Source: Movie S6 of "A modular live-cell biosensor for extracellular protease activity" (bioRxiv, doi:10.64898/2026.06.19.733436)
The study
The authors build a genetically encoded membrane-spanning sensor for proteases acting outside the cell and film it in living human cell lines, here HEK293T. The sensor has mEGFP outside the cell, a TEV protease (TEVp) cleavage site, a neuregulin transmembrane segment, and FusionRed (FR) with a nuclear localisation signal inside the cell.

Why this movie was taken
It is part of characterising the sensor, testing the role of γ-secretase, a protease that cuts within the membrane. Four conditions are shown in a 2 x 2 layout: PBS (no TEVp), 20 U TEVp, 20 U TEVp with DAPT, and 20 U TEVp with Compound E (CompE). DAPT and CompE inhibit γ-secretase and were given 1 h before imaging. Each condition has three panels: overlay (mEGFP cyan, FR magenta), mEGFP alone and FR alone in grey. TEVp or PBS is added at time 0. Spinning-disk confocal; the clock runs from -10 to 110 min, about 2 min per frame. Scale bars 10 µm.

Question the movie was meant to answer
Where are the mEGFP and FR signals over time in each condition, and does inhibiting γ-secretase make a difference?

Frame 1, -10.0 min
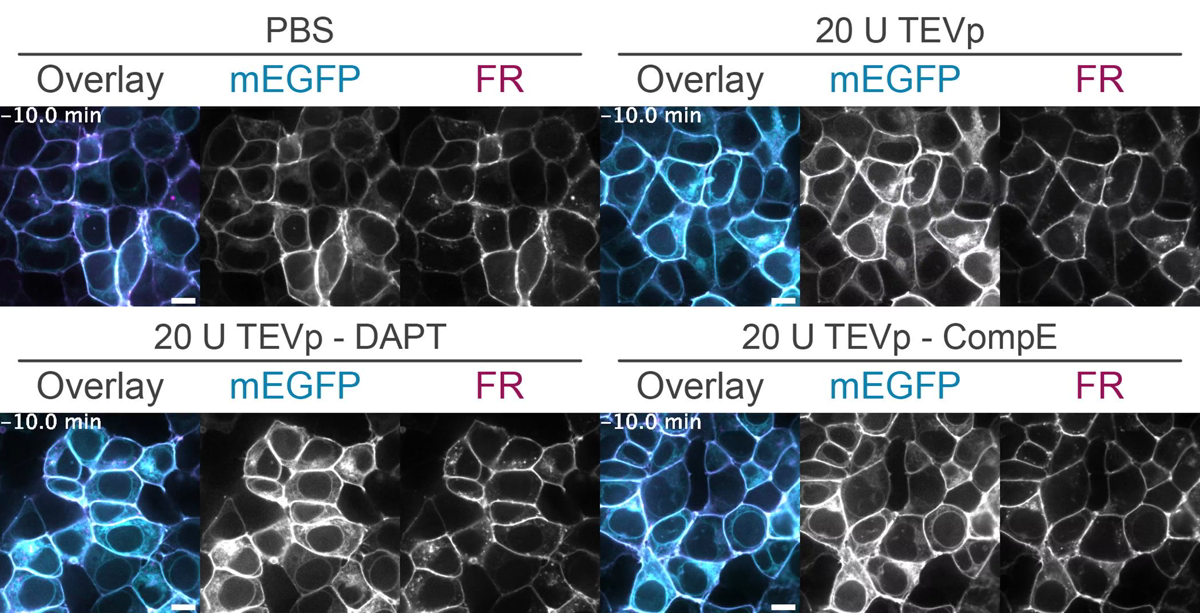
These HEK293T cells carry an intact sensor that spans the plasma membrane, with mEGFP facing the medium and FR, with its nuclear localisation signal, tethered in the cytoplasm. Added TEVp should cut the extracellular site and release mEGFP. The short membrane stub left behind resembles the product of natural ectodomain shedding, which in Notch and neuregulin is the form γ-secretase prefers to cut. A second cut within the membrane would free FR for import into the nucleus. DAPT and CompE, already on their cells for about an hour, test whether that second step needs γ-secretase.

Ten minutes before addition, all four populations are in the uncleaved state: mEGFP and FR trace the same cell borders, and nuclei are dark in FR, so little FR has been freed, with or without inhibitor. mEGFP also marks a reticular network and the nuclear rim, most likely newly made sensor in the endoplasmic reticulum, where its mEGFP faces the lumen, out of reach of TEVp. FR is weaker there, perhaps because it matures more slowly. Scattered FR puncta inside cells are probably endosomes or lysosomes: mEGFP would lie in their acidic lumen and dim, while FR on intact sensor still faces the cytosol. Expression varies between cells, so each is best compared with its own baseline.

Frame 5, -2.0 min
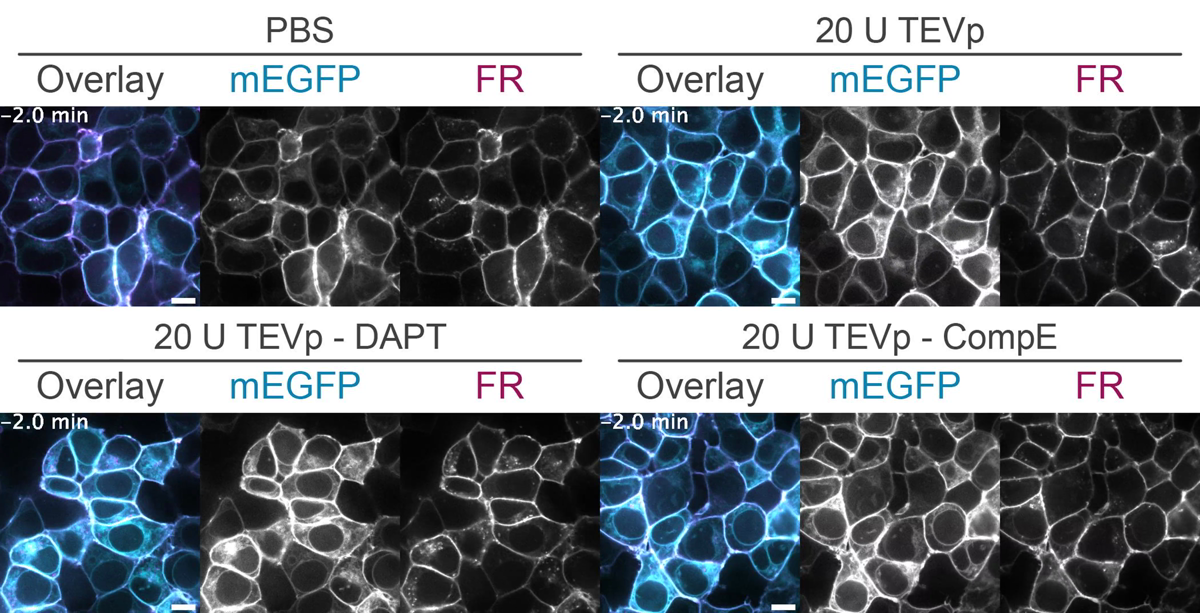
The sensor stays intact in all four populations during the last minutes before addition. mEGFP and FR still share the same cell borders at essentially unchanged average brightness, and nuclei remain dark in FR, so neither release of mEGFP nor freeing of FR can be detected. Any background shedding or γ-secretase cutting is therefore too slow, or its products too short-lived, to build up visibly in eight minutes. The cells with and without DAPT or CompE look alike, as expected if γ-secretase has little cut sensor to act on.

The cells themselves are not still: neighbours shift and reshape their contacts, most clearly in the population due to receive TEVp alone, where the optical slice probably cuts some cells at a slightly different height. A few of their borders turn patchier in FR while others sharpen, with no net loss, so this is movement and focus rather than cleavage or bleaching. Later border losses must exceed this drift to count as cutting.

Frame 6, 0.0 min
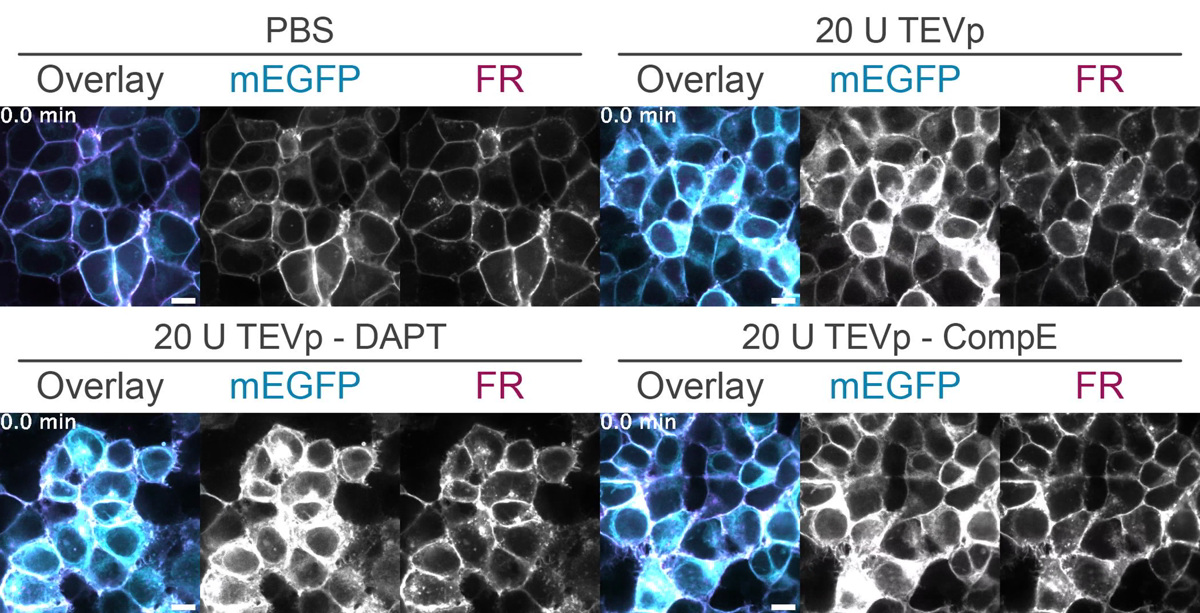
All three populations given TEVp react abruptly to the addition, most visibly in cell shape. Within two minutes their smooth outlines become crumpled and ruffled. In the DAPT-treated cluster, cells round up, pull apart in places and bristle with short spikes, probably retraction fibres or folded membrane. PBS cells barely change, so adding liquid is not enough. Nor is sensor cutting the trigger: in a companion movie of this study, cells whose sensor lacks the cleavage site also ruffle and brighten on receiving the same TEVp dose. The enzyme stock probably draws water out of the cells: TEVp is commonly stored in glycerol, and a hyperosmotic jolt would shrink cells this quickly. Contraction triggered another way is possible.

mEGFP and FR both brighten at borders and in the cytoplasm, which more likely reflects crowded, folded membrane and shrunken cytoplasm, plus a shift in focal height. FR gains more than mEGFP, their border ratio rising by about a fifth in all three TEVp populations but not in PBS. The first cut may thus already have begun, although the site-less sensor shows a smaller ratio rise, so part of it is not cutting. Nuclei remain darker than their surroundings in FR and brighten about equally with or without inhibitor, so release by γ-secretase is not yet detectable. This shape-disturbed frame is a poor baseline for cleavage.

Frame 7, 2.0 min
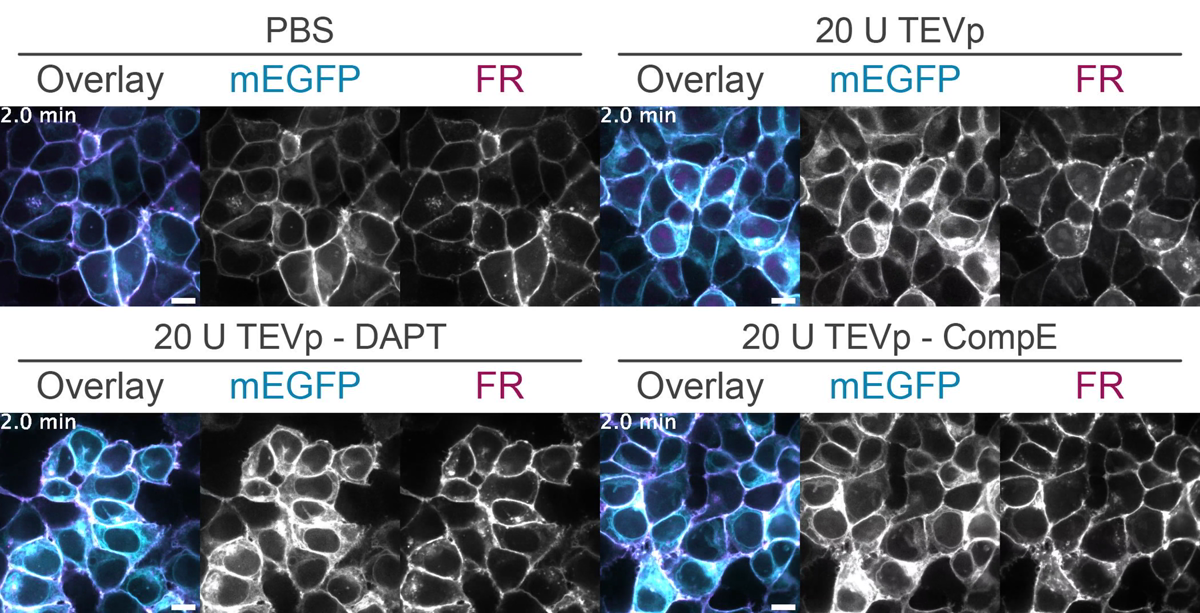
The sensor's second cut has begun in the cells given TEVp alone: their nuclei now carry a diffuse FR haze about twice the level before addition, with faint brighter spots inside, and look tinted in the overlay. The cytoplasm is hazy too and still outshines the nucleus, as expected if γ-secretase frees FR into the cytosol before import concentrates it. In the DAPT and CompE cells, nuclei that brightened during the shape disturbance have fallen back close to their earlier level, and PBS nuclei stay dark, so this first difference fits γ-secretase freeing FR from the membrane. It is still weak and uneven between cells.

The first cut proceeds with inhibitor too. Borders in both the DAPT and CompE cells shift toward FR as mEGFP dims relative to it, as expected if TEVp releases mEGFP but leaves FR on an uncut stub. The reticular and nuclear-rim mEGFP persists, fitting a pool in the ER that TEVp cannot reach.

Cells in the TEVp-treated populations are also regaining smoother outlines, and the DAPT cluster has fewer spikes. Such quick recovery favours a transient osmotic or mixing shock, though refocusing may explain part of the overall dimming.

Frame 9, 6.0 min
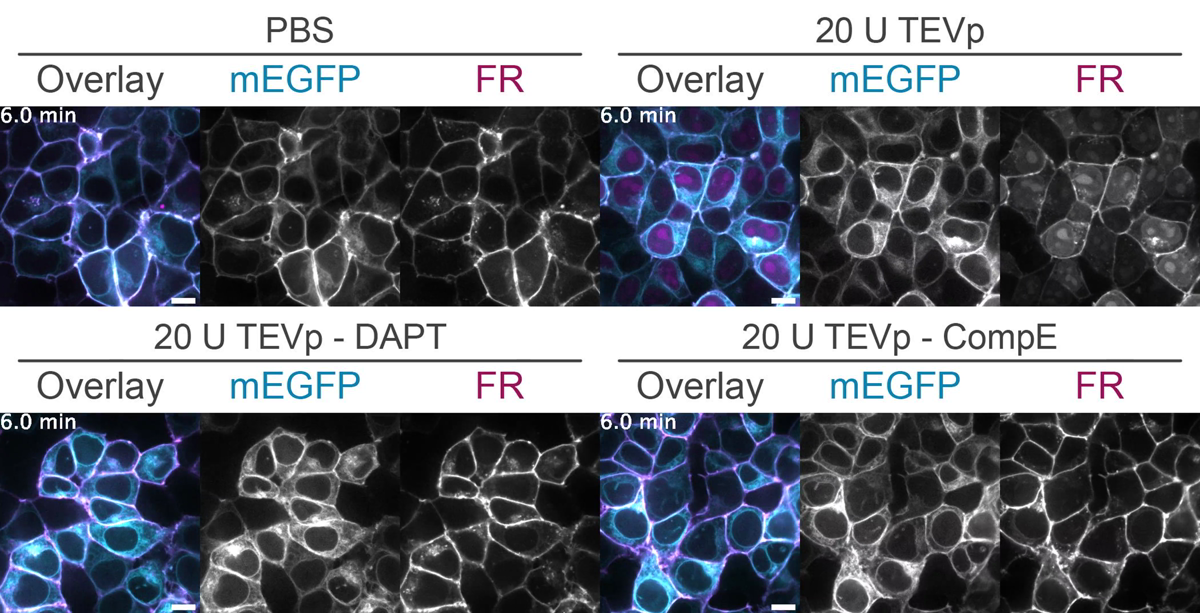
The TEVp-only cells now run the whole cascade: γ-secretase frees FR from the membrane, and FR accumulates in the nucleus. The haze of 2 min has grown fast, reaching roughly 60% of its 28-min level, and nearly every visible nucleus now carries FR. The average nucleus has just drawn level with, or slightly above, its own cytoplasm, so import is beginning to concentrate the freed fragment. Brighter spots inside are probably nucleoli, where the basic nuclear localisation signal can bind RNA. FR at these cells' borders fades over the same minutes, fitting a transfer from membrane to nucleus rather than new synthesis, which would be too slow. Nuclear brightness varies from cell to cell, probably tracking sensor expression.

In the DAPT and CompE cells, the first cut goes ahead but the second is blocked. Border mEGFP weakens as the released domain diffuses away, while FR stays sharp at the membrane and nuclei stay dark. This inhibitor contrast strengthens the earlier reading. mEGFP remaining in the ER and nuclear rim stands out in all TEVp-treated populations, as expected for protected sensor. PBS cells keep both signals at their borders.

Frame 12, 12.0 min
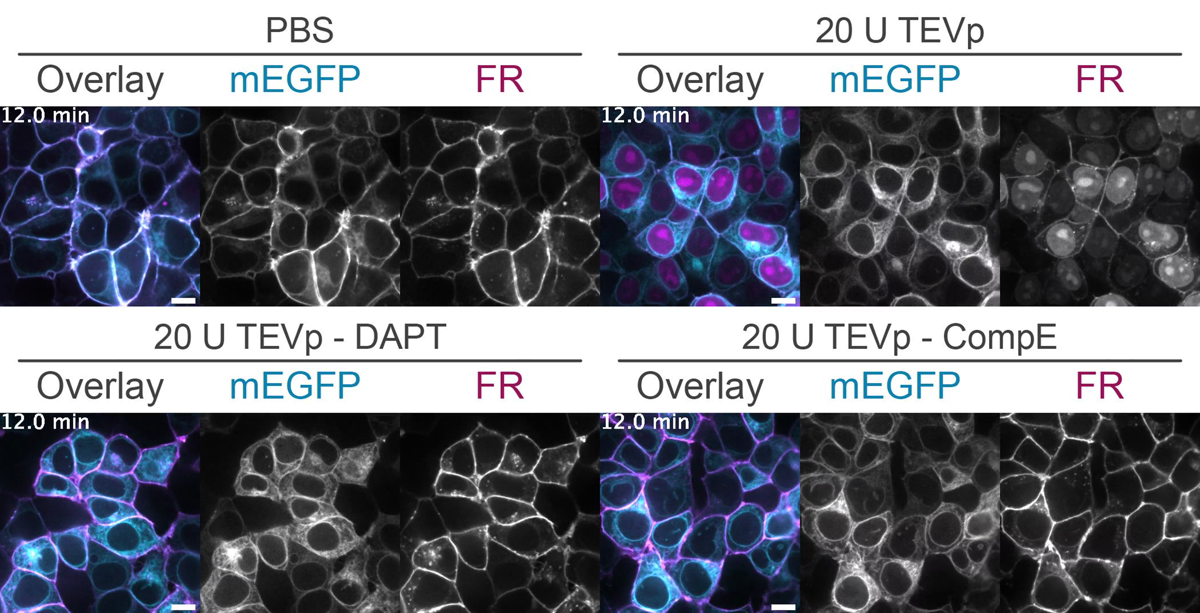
In the TEVp-only cells, γ-secretase keeps releasing FR faster than it is lost, so the nuclei go on brightening, though the steepest gain came in the first few minutes. On average they now outshine their cytoplasm by about half, with the probable nucleoli brightest. Nuclei stay dark in mEGFP, showing that only the cytoplasmic half of the sensor travels there. Border mEGFP fades further, exposing the protected ER and nuclear rim.

A few tight contacts between strongly expressing cells lag behind, keeping both mEGFP and FR. Retaining both suggests sensor not yet cut, probably because TEVp diffuses slowly into narrow clefts, although two apposed membranes also add their signals there.

DAPT and CompE cells continue to separate the two cuts: border mEGFP weakens, most clearly with CompE, while FR remains sharp at the membrane and nuclei stay dark. Two inhibitors giving the same block strengthens the case for γ-secretase. The uncleaved stub evidently persists at the surface over this period. PBS cells move and reshape but keep both signals at their borders, arguing against bleaching as the main cause of mEGFP loss.

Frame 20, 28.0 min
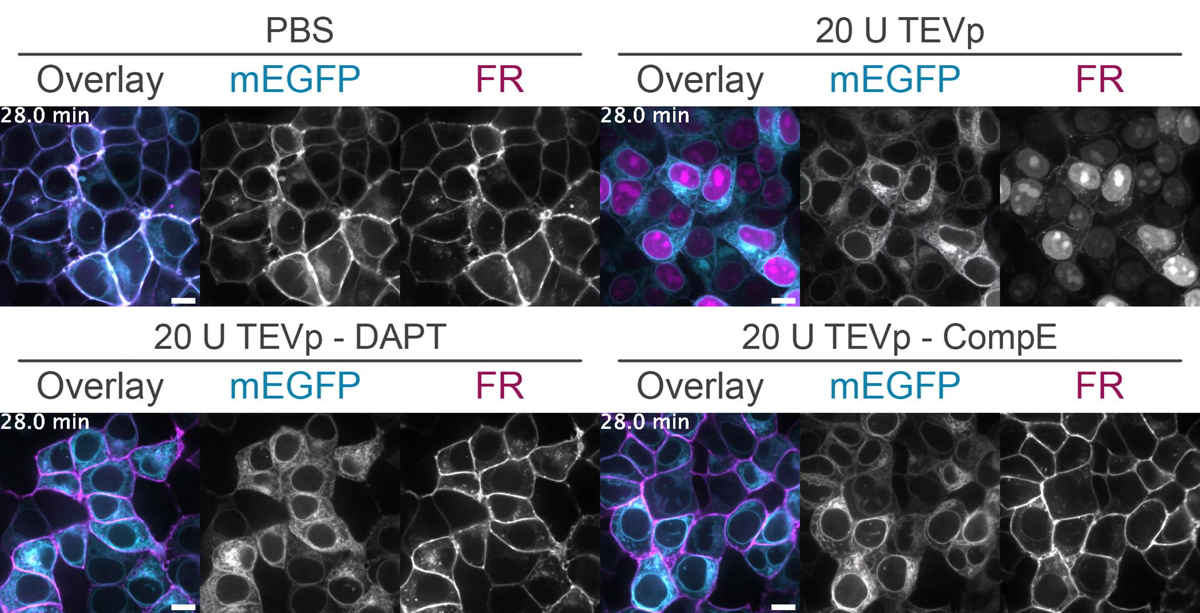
In the TEVp-only cells, γ-secretase has now cleared most of the visible membrane FR: the borders have nearly vanished in FR while the brightest nuclei have become brighter still, with the probable nucleoli standing out. The tight contacts that lagged at 12 min have lost both mEGFP and FR, so their sensor was delayed rather than resistant, which fits slow TEVp entry into narrow clefts. As this surface pool runs out, further nuclear gain probably depends increasingly on new sensor arriving from the ER, where the mEGFP network and nuclear rim remain. Scattered cytoplasmic FR puncta probably hold endocytosed sensor or fragments.

DAPT and CompE cells also lose mEGFP at contacts inside the clusters, so TEVp reaches these too, yet FR stays sharp at the membrane and nuclei remain dark. The block therefore holds for nearly half an hour, with stub removal by endocytosis or other proteases too slow to empty the surface. PBS cells reshape but keep both signals at their borders.

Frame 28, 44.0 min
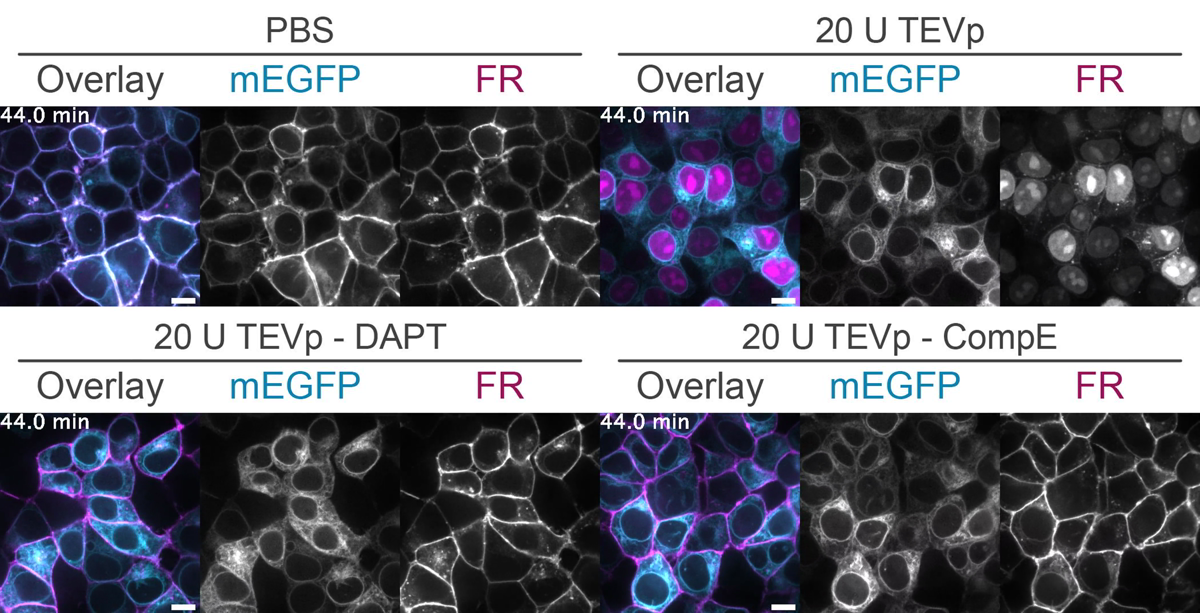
The TEVp-only cells have moved from a burst of FR release to a near-steady state. Their nuclei stay loaded with FR and the probable nucleoli remain brightest, but the gain since 28 min is only about 5%, and membrane borders are still almost absent in FR. The surface pool is probably largely spent. γ-secretase may now mainly process the trickle of newly delivered sensor, balanced by FR loss, or freed FR may simply be long-lived; near-saturated display of the brightest nuclei could hide some further rise. FR puncta persist in the cytoplasm, and mEGFP still fills the ER, with brighter patches beside some nuclei that may be Golgi.

In DAPT and CompE cells, FR remains sharp at the membrane and nuclei stay dark, so the block shows no sign of leaking. Some FR puncta lie inside these cells, probably endocytosed stub, but too little to deplete the surface. In the upper part of the DAPT cluster, one round nucleus becomes dented from 42 min: its mEGFP-marked rim pushes inward at one side, beneath a bright knot of ER. Prophase nuclei can be indented beside a centrosome, but interphase nuclei fold too. PBS cells remodel their contacts, keeping both signals there, so movement alone does not separate mEGFP from FR.

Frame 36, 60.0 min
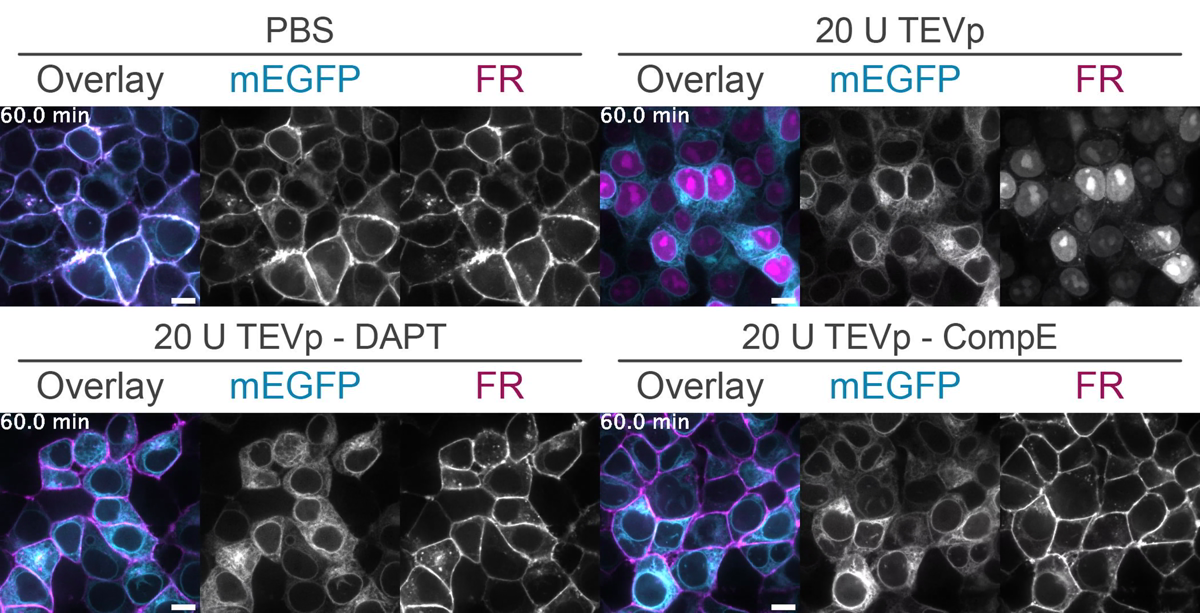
The TEVp-only cells have settled at their plateau: nuclei stay loaded with FR, the brightest barely change, and some dimmer ones look slightly fainter, while the borders stay almost empty of FR. This fits a spent surface pool, with γ-secretase release roughly balancing FR loss, or freed FR that turns over slowly. PBS borders do not lose FR over the same time, which gives little support for strong bleaching.

DAPT and CompE cells still hold FR at the membrane with dark nuclei an hour after TEVp, so the uncut stub is long-lived there. The dented DAPT nucleus breaks down: the notch deepens to 48 min, and by 50 min much of the mEGFP-marked rim has collapsed into strands reaching across the nucleus. A reticular mesh fills the middle of the rounded cell by about 60 min. The visible sequence, from local dent to torn envelope, makes entry into mitosis the likely reading and a simple change of optical slice unlikely, although no chromosomes or spindle are labelled.

A strongly expressing PBS cell extends fingerlike ruffles over its neighbour, growing most by 58–60 min. Both mEGFP and FR brighten there, indicating folded membrane carrying intact sensor rather than cleavage.

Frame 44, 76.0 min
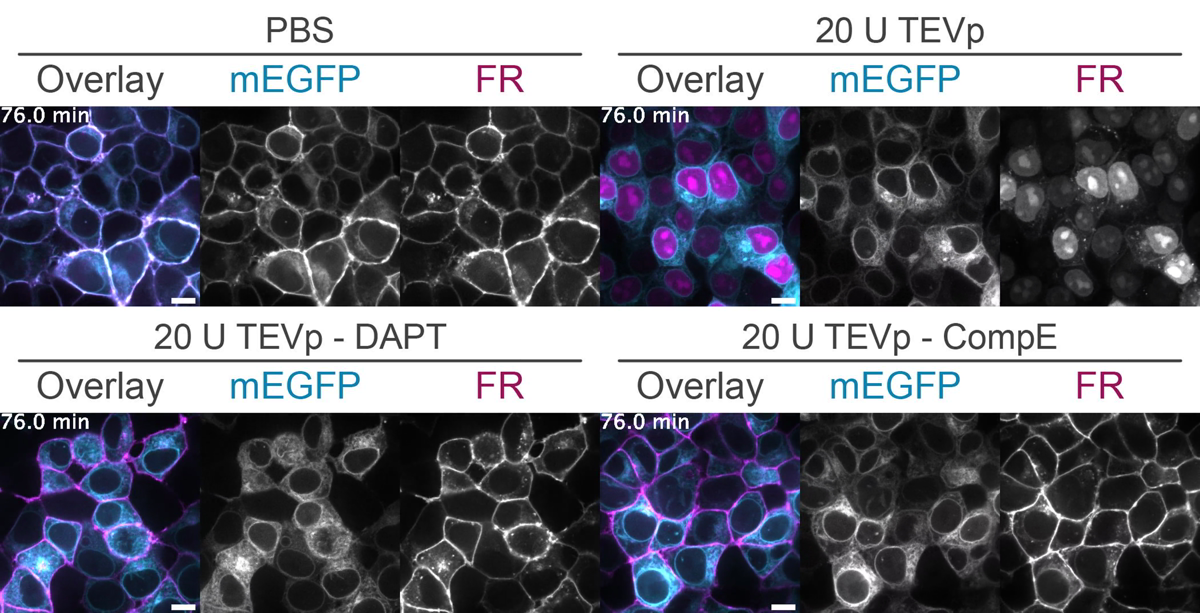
Two DAPT-treated cells are probably in mitosis. A second one, low in the cluster, loses its smooth mEGFP-marked nuclear rim: it wrinkles by 62 min and breaks into inward-reaching strands by 66–68 min. By 76 min the cell has rounded, with reticular mEGFP around and across a darker centre. Neighbours keep sharp nuclear rims, one with stable strands inside, so this is envelope breakdown rather than a focal shift. The earlier cell remains rounded without visible division.

FR stays mainly on this second cell's border even without a nuclear barrier. Its absence from the interior therefore points to blocked release by γ-secretase, not blocked import. The other DAPT cells and CompE cells keep membrane FR and dark nuclei.

TEVp-only cells hold their nuclear FR plateau. The strongly expressing PBS cell withdraws its ruffles, and mEGFP and FR dim there together while its borders keep both, supporting membrane folding as the cause of the brightening. Another PBS cell, smaller and dimmer, starts to shrink and bleb from about 68 min. Its cortex is probably detaching locally or the cell is stressed or dying; mEGFP and FR outline the bulges together, so its sensor stays intact.

